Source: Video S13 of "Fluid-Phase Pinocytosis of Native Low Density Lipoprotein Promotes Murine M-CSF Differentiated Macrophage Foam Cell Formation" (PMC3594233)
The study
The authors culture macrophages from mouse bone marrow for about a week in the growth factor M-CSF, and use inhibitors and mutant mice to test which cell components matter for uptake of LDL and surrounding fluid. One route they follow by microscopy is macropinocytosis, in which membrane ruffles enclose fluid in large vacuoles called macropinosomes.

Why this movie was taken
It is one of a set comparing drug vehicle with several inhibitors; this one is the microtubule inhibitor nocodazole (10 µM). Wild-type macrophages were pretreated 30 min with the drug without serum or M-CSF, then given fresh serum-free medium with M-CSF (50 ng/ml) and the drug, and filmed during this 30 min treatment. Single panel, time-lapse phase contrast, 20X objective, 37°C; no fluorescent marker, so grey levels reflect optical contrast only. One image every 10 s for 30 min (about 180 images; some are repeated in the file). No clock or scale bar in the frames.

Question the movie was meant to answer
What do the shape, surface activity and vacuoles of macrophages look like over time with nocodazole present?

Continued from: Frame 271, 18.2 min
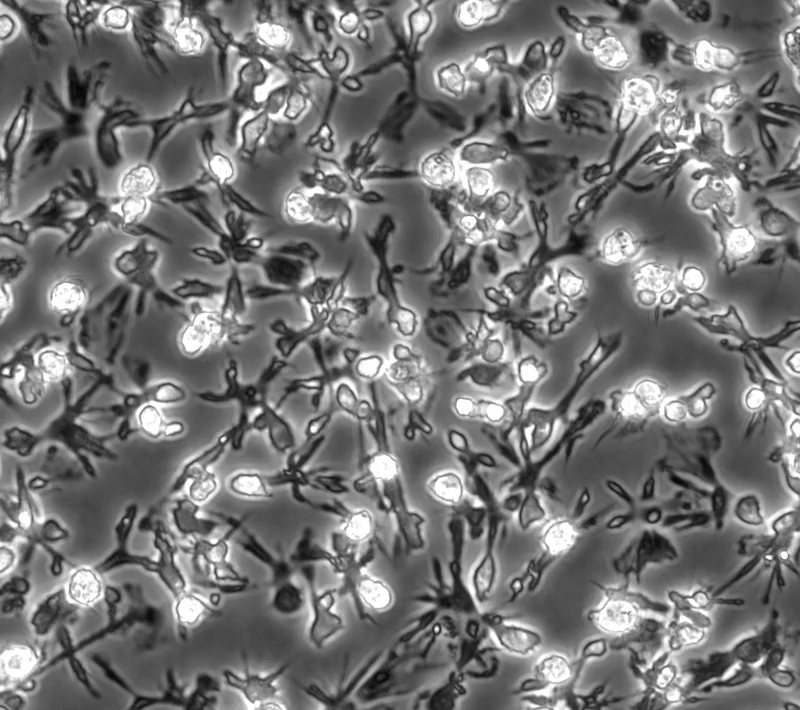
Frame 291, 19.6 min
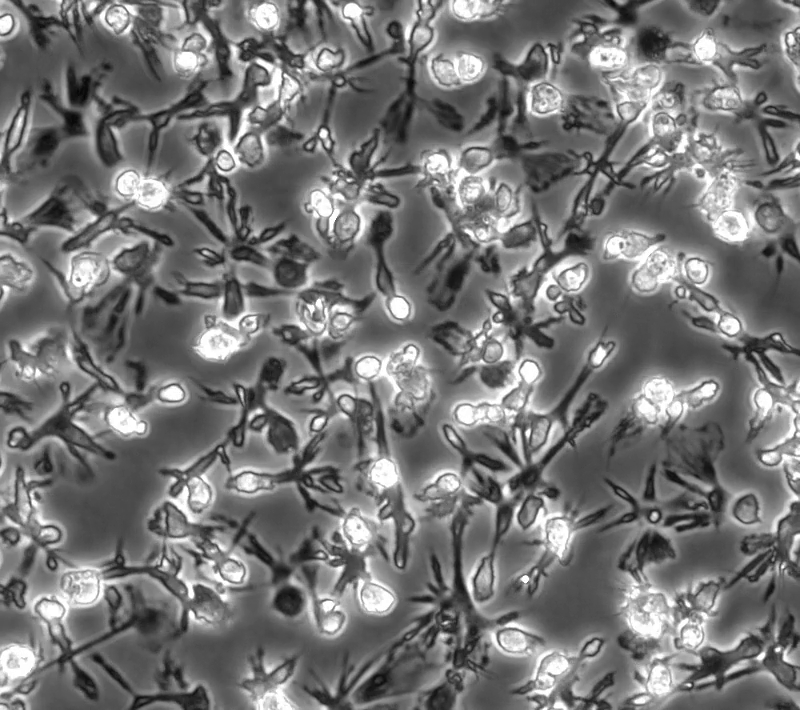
Several rounded macrophages re-spread, so rounding in nocodazole is often reversible. One isolated sphere first shrinks over about a minute to a small, ringed body with short spikes, then becomes a broad, grey cell with pointed corners within about 20 seconds. Below it, another loses its brightness over about half a minute and ends as a thin, ragged sheet. Falling cortical tension with renewed adhesion and actin assembly at the margin would explain both. The first cell's pale outer fringe spreads while its centre is still thick, which favours a margin pushing outward over simple collapse of a rounded body.

Contraction continues elsewhere: a grey lobe at the end of an arm compacts into a small, bright body. Two touching rounded cells instead pivot around each other without spreading, as weakly anchored neighbours could.

The re-spread cell contains small, round profiles that could be vacuoles or its nucleus, revealed by thinning, but I see no ruffle enclosing them.

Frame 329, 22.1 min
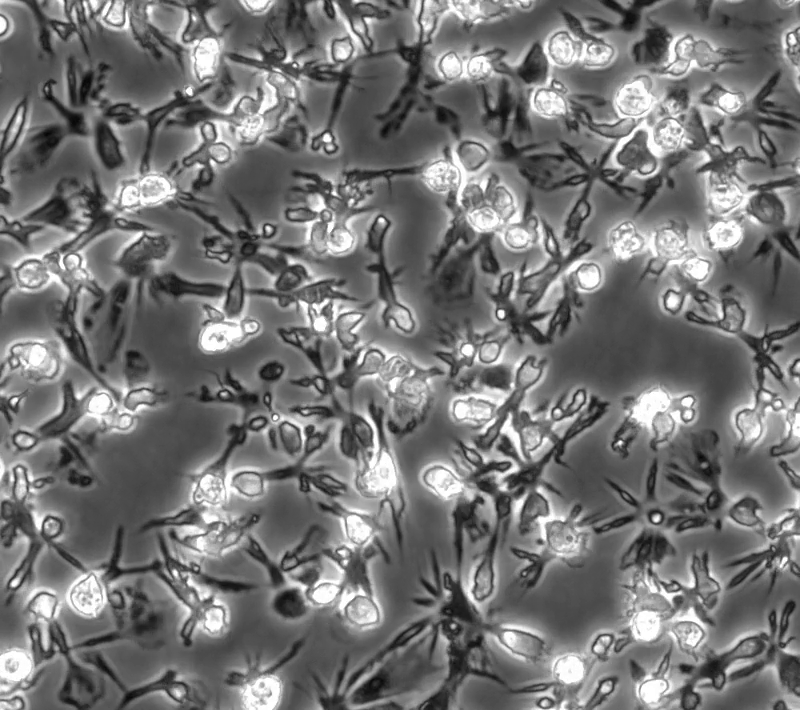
The macrophages still complete rounds of spreading and contraction with nocodazole present, and one does both here. Near the centre of the field, a bright, rounded cell flattens within about half a minute, becomes a dark, granular disc, then draws up over the last minute into a compact, bright oval. A brief fall in cortical tension with re-adhesion, then renewed actomyosin pull, would explain this.

To its left, a star-shaped cell loses thickness from its arms. One wide arm narrows over about a minute behind a dark knob, which ends as an oval apparently separate from the cell, with small beads between. Pearling under tension could produce this, although a thin tether may remain unseen and I cannot show scission. The dark, flat body beside it also gives way: within about a minute its dark, spread area almost disappears as it draws up into smaller, paler ovals, which fits contraction from a flat state and need not mean that the cell has broken apart.

Lower down, a ragged, spread cell contracts into a bright sphere, while its lobed neighbours become a thin, spiky sheet. Several small, round profiles appear in a bright cell on a strand, possibly vacuoles, but I see no ruffle forming them.

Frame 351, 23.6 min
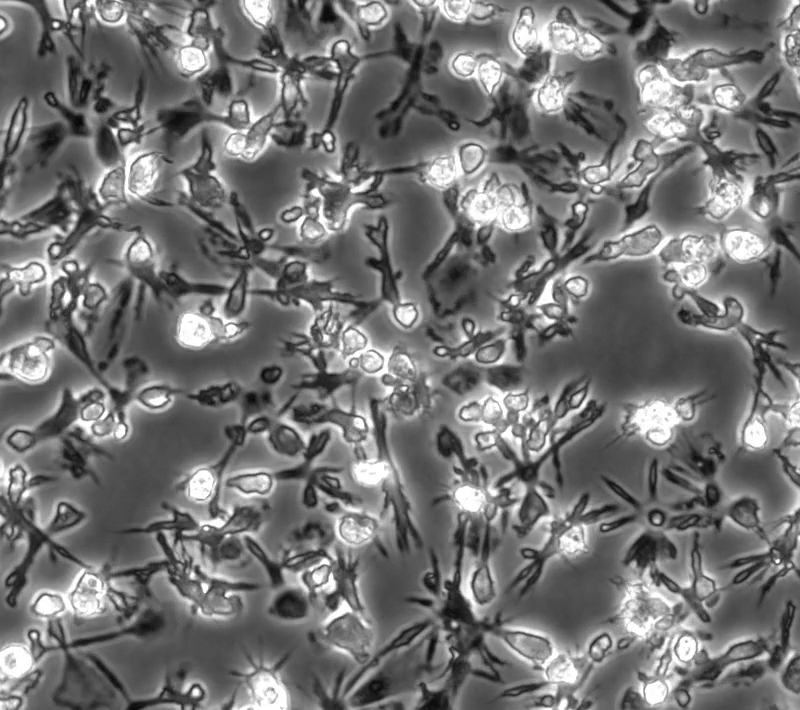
The macrophages are redistributing material between cell bodies and adherent processes, so contraction in one part of a cell can accompany spreading in another. On a central strand, a crumpled, bright body compacts over about a minute into a small oval, while the strand beside it broadens into a dark, fingered foot. Cortical contraction could drive cytoplasm into the foot as actin extends its margin, though two overlapping cells could look alike.

Below, a rounded cell flattens within about 15 seconds into a grey, angular sheet that persists, so this re-adhesion holds better than earlier ones. At the gap's upper edge, a rounded body stretches along an arm. Near the lower margin, another cell becomes rough and fringed with fine spikes, probably filopodia or retraction fibres.

The dark oval left by the thinning arm stays in place while the bright bead near it disappears; that fits an adherent fragment, but does not prove scission. A central bright cell divides into round lobes, more likely blebs or overlapping cells than macropinosomes; I see no ruffle closing.

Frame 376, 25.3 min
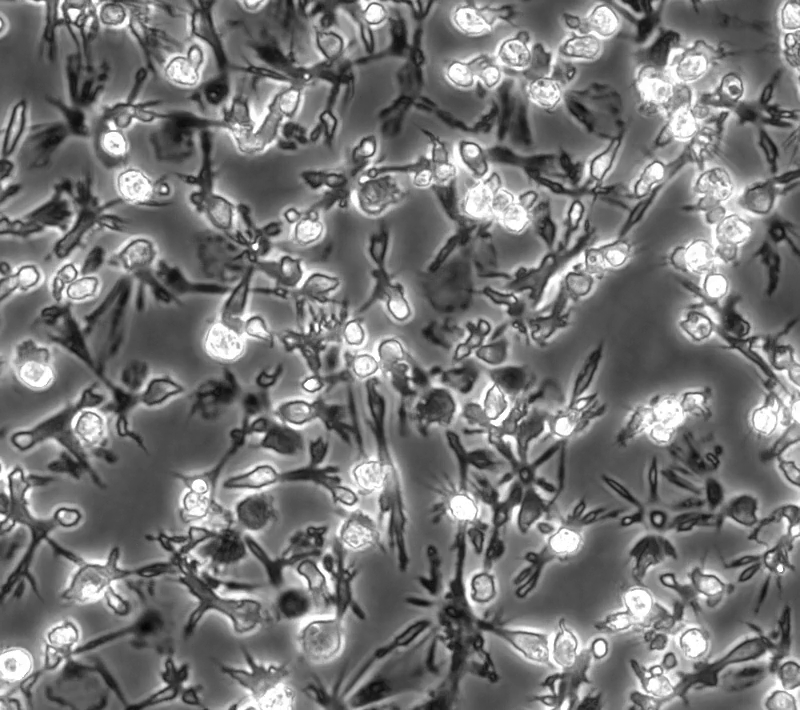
The macrophages still keep thin sheets open with nocodazole present, and here one lasts the whole interval. Beside the hub of a star-shaped cell, a thin sheet, already faintly present at the start, darkens in patches over the first half minute, pales for about 20 seconds to little more than a rim, then darkens again with an irregular edge and remains to the end. Actin assembly with renewed adhesion probably sustains it, making it a stronger lamella candidate than earlier ones; the dark patches may be places where the sheet lies closest to the substrate.

On an arm just above, a grey body flattens into a dark, ragged disc, then draws up within about a minute into a brighter oval. Two adjoining cells meanwhile contract into separate spheres, consistent with cortical tension breaking their contact. The elongated body at the gap's upper edge becomes two joined rounded bodies, as in pearling, and the angular sheet whose re-adhesion I thought was holding appears to round up.

A bright cell raises curved lobes and ends larger and rounder, with several pale, round profiles inside. These are plausible vacuoles, but its surface folds could look similar, and I cannot trace any lobe closing into a macropinosome.

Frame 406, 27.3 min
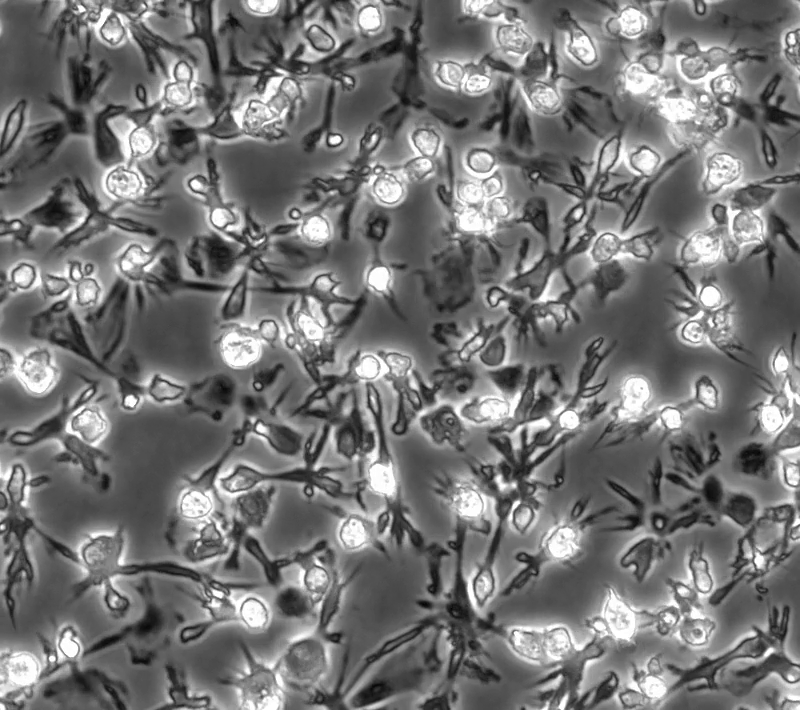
Contraction gains ground in several macrophages, and one shows how cell bodies end up tethered. Near the centre of the field, an elongated body is drawn up toward the junction of its arms over about a minute and compacts into a bright sphere. The flat foot above shrinks to a small knob on a thin stalk, while fine threads still run to the substrate below. Actomyosin probably pulls the cortex inward faster than adhesions release, leaving retraction fibres, though some threads could be filopodia. A granular, flattened cell above also thickens into a rounded body.

Other cells do the reverse: at the gap's upper edge, the long, bright body flattens into a dark, branched sheet with a fingered margin, so re-spreading is still possible late in treatment. The crumpled mass across the gap resolves into separate rounded bodies above dark, spiky processes; pearling or separation of overlapping cells would both fit.

One large, rounded cell still contains pale profiles, but they shift in number and outline, so vacuoles remain unproven and I see no ruffle closing.

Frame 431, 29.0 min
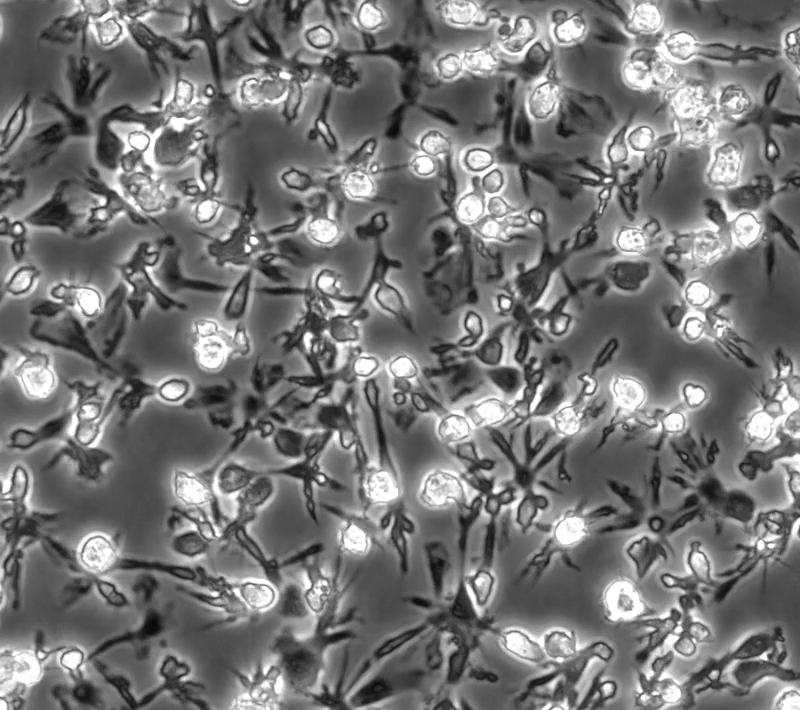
Several macrophages re-spread late in treatment, so the contraction I stressed last time was again reversible, but others round up at the same time and the field as a whole does not shift either way. The tethered sphere near the centre of the field elongates within about a minute into a grey spindle extending down its lower threads, while the knobbed stalk above remains. Those threads therefore probably stayed adherent and guided cytoplasm back out as cortical tension fell. To its left, a bright cell on a strand flattens into dark, fingered processes, and a large, granular sphere farther up becomes a grey, ragged body. Beside that body, a dark, ragged sheet rounds into a smooth disc, although overlapping cells obscure its origin.

Contraction continues elsewhere: the long-lived sheet beside the star-shaped hub loses its dark, spread area around the middle of the interval, so even that adhesion was not permanent. Near the lower margin, an angular cell becomes a bright ring around a darker centre, and a grey cell at the end of a long arm rounds up.

The large cell with pale profiles crumples, then raises curved lobes from one side as its main body shrinks. These could be ruffles or blebs; profiles remain, but I see no ruffle closing into a macropinosome.

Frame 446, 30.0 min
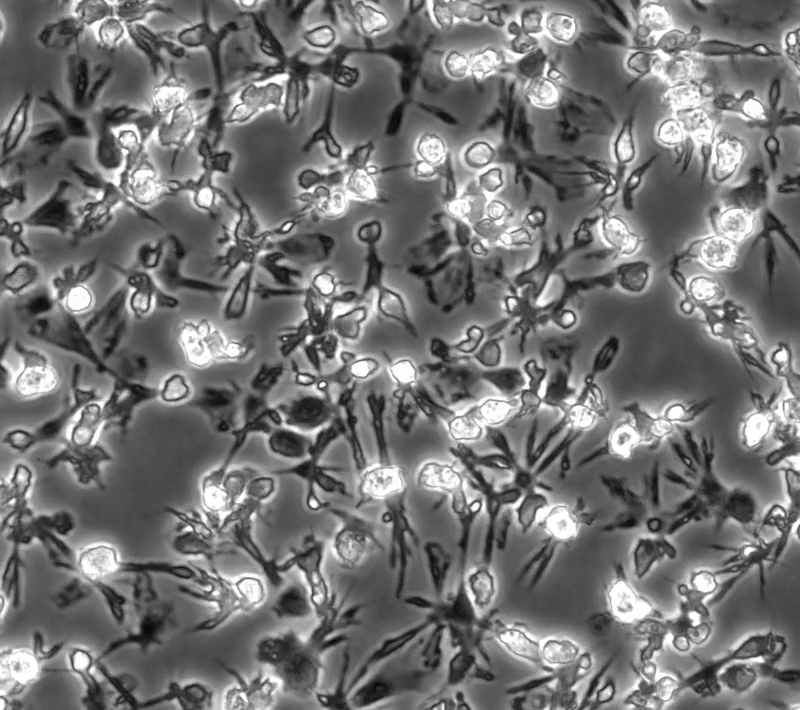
The macrophages end the recording still cycling between contraction and adhesion, so nocodazole has not driven them into one final shape. Beside the open gap, a rounded cell stretches into a spindle within about half a minute, then shortens again toward its upper end. Across the gap, the grey, ragged body draws up into a compact sphere against its neighbour. On the strand below, one sphere dwindles to a bead and is lost among the processes, as cytoplasm drains or spreads into them.

The bright cell below the field's centre flattens into a grey, granular disc, while a small cell at the gap's lower edge puts out pointed processes. The ringed cell near the lower margin elongates and loses its dark centre, again favouring phase optics over a vacuole.

A large, bright cell splits its outline into round lobes, probably blebs. Surface activity clearly persists, but macropinosome formation remains unproven, because I could not follow a ruffle closing. Vehicle-treated macrophages filmed in the same set show, at this stage, many small, bright, round vacuoles inside flat cytoplasm, and I find no comparable clusters here. Vacuoles are therefore probably fewer with the drug, though thick, rounded cells could hide some.

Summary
In macrophages generally, M-CSF activates actin-driven protrusion, myosin pulls the cortex inward, and microtubules help balance the two by restraining Rho and supporting long processes. In dendritic cells, nocodazole raises RhoA activity and myosin phosphorylation, an effect ROCK inhibition reverses (PMC7265309). These cells began the movie (0.0 min) already divided between thick, phase-bright rounded bodies and flat cells with radiating arms, and that mixture persisted to 30.0 min: phase-bright material covered 5–6% of the field throughout. Within it, individual cells changed shape quickly, some between images 10 s apart. One extended a long arm at 3.0 min that beaded by 4.6 min. Others grew fingers (9.3 min) or opened thin sheets; one sheet withdrew by 12.5 min, while another, beside a star-shaped hub, lasted from about 24 to 28 min. Two cells beside the open gap became spheres at 15.4 min and turned irregular by 16.9 min, and other spheres re-spread at 19.6 and 29.0 min. Contraction and adhesion therefore remained active and largely reversible, probably with raised Rho-driven tension under nocodazole.

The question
The movie answers this partly. Shape and surface activity are clear: with nocodazole present, macrophages are rounded, lobed or star-shaped, with narrow, branched arms and few broad margins (0.0, 7.6, 15.4, 22.1 and 30.0 min). They keep extending, blebbing or folding, contracting and re-spreading. Vehicle-treated macrophages in companion films are instead mostly broad or elongated, with clusters of bright, round vacuoles in flat cytoplasm. Bright spots ringed by dark cytoplasm and lasting at least 30 s numbered 22 here against 92 and 175 in two vehicle films, and most of the 22 were gaps between arms, or beads. A few spots inside flat bodies (about 9–11 and 16–17 min) are possible vacuoles. I never saw a ruffle close around fluid, and several dark centres came and went with rounding (15.4–18.2 min). Visible macropinosomes are thus probably reduced, but thick, rounded cells could hide some, and one field per condition without pre-drug images cannot fix the size of the effect. Elsewhere, nocodazole-treated macrophages kept well-formed ruffles (PMC9866147), so losing microtubules need not abolish ruffling.

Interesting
1. Neighbours round and re-spread out of step (6.1, 13.8, 15.4–19.6 min), while the field as a whole shows no trend. Each cell may have its own excitable contractile cycle, perhaps driven by GEF-H1 and Rho. The asynchrony is clear; the mechanism is a guess. A RhoA biosensor, ROCK inhibition and GEF-H1 knockdown, compared with vehicle, would test it.

2. Several star-shaped hubs, such as one near the lower margin, remain in similar places from 0.0 to 30.0 min while rounded bodies around them change. They may be more strongly adherent cells, or anchored arms that overlying cells use as tracks. Persistence is fairly sure; cell identity is not. Sparse membrane labelling with paxillin or vinculin imaging would separate these possibilities.

3. Arms bead (4.6 min), and one leaves a dark oval that appears separate at 22.1 min and stays almost in place to 30.0 min. This could be pearling under tension, even shedding of an adherent fragment; nocodazole-treated dendritic cells can rupture into pieces when their protrusions compete (PMC7265309). Confidence is moderate for beading, low for scission. A membrane dye, photobleaching across the neck, tubulin staining and drug washout would test it.

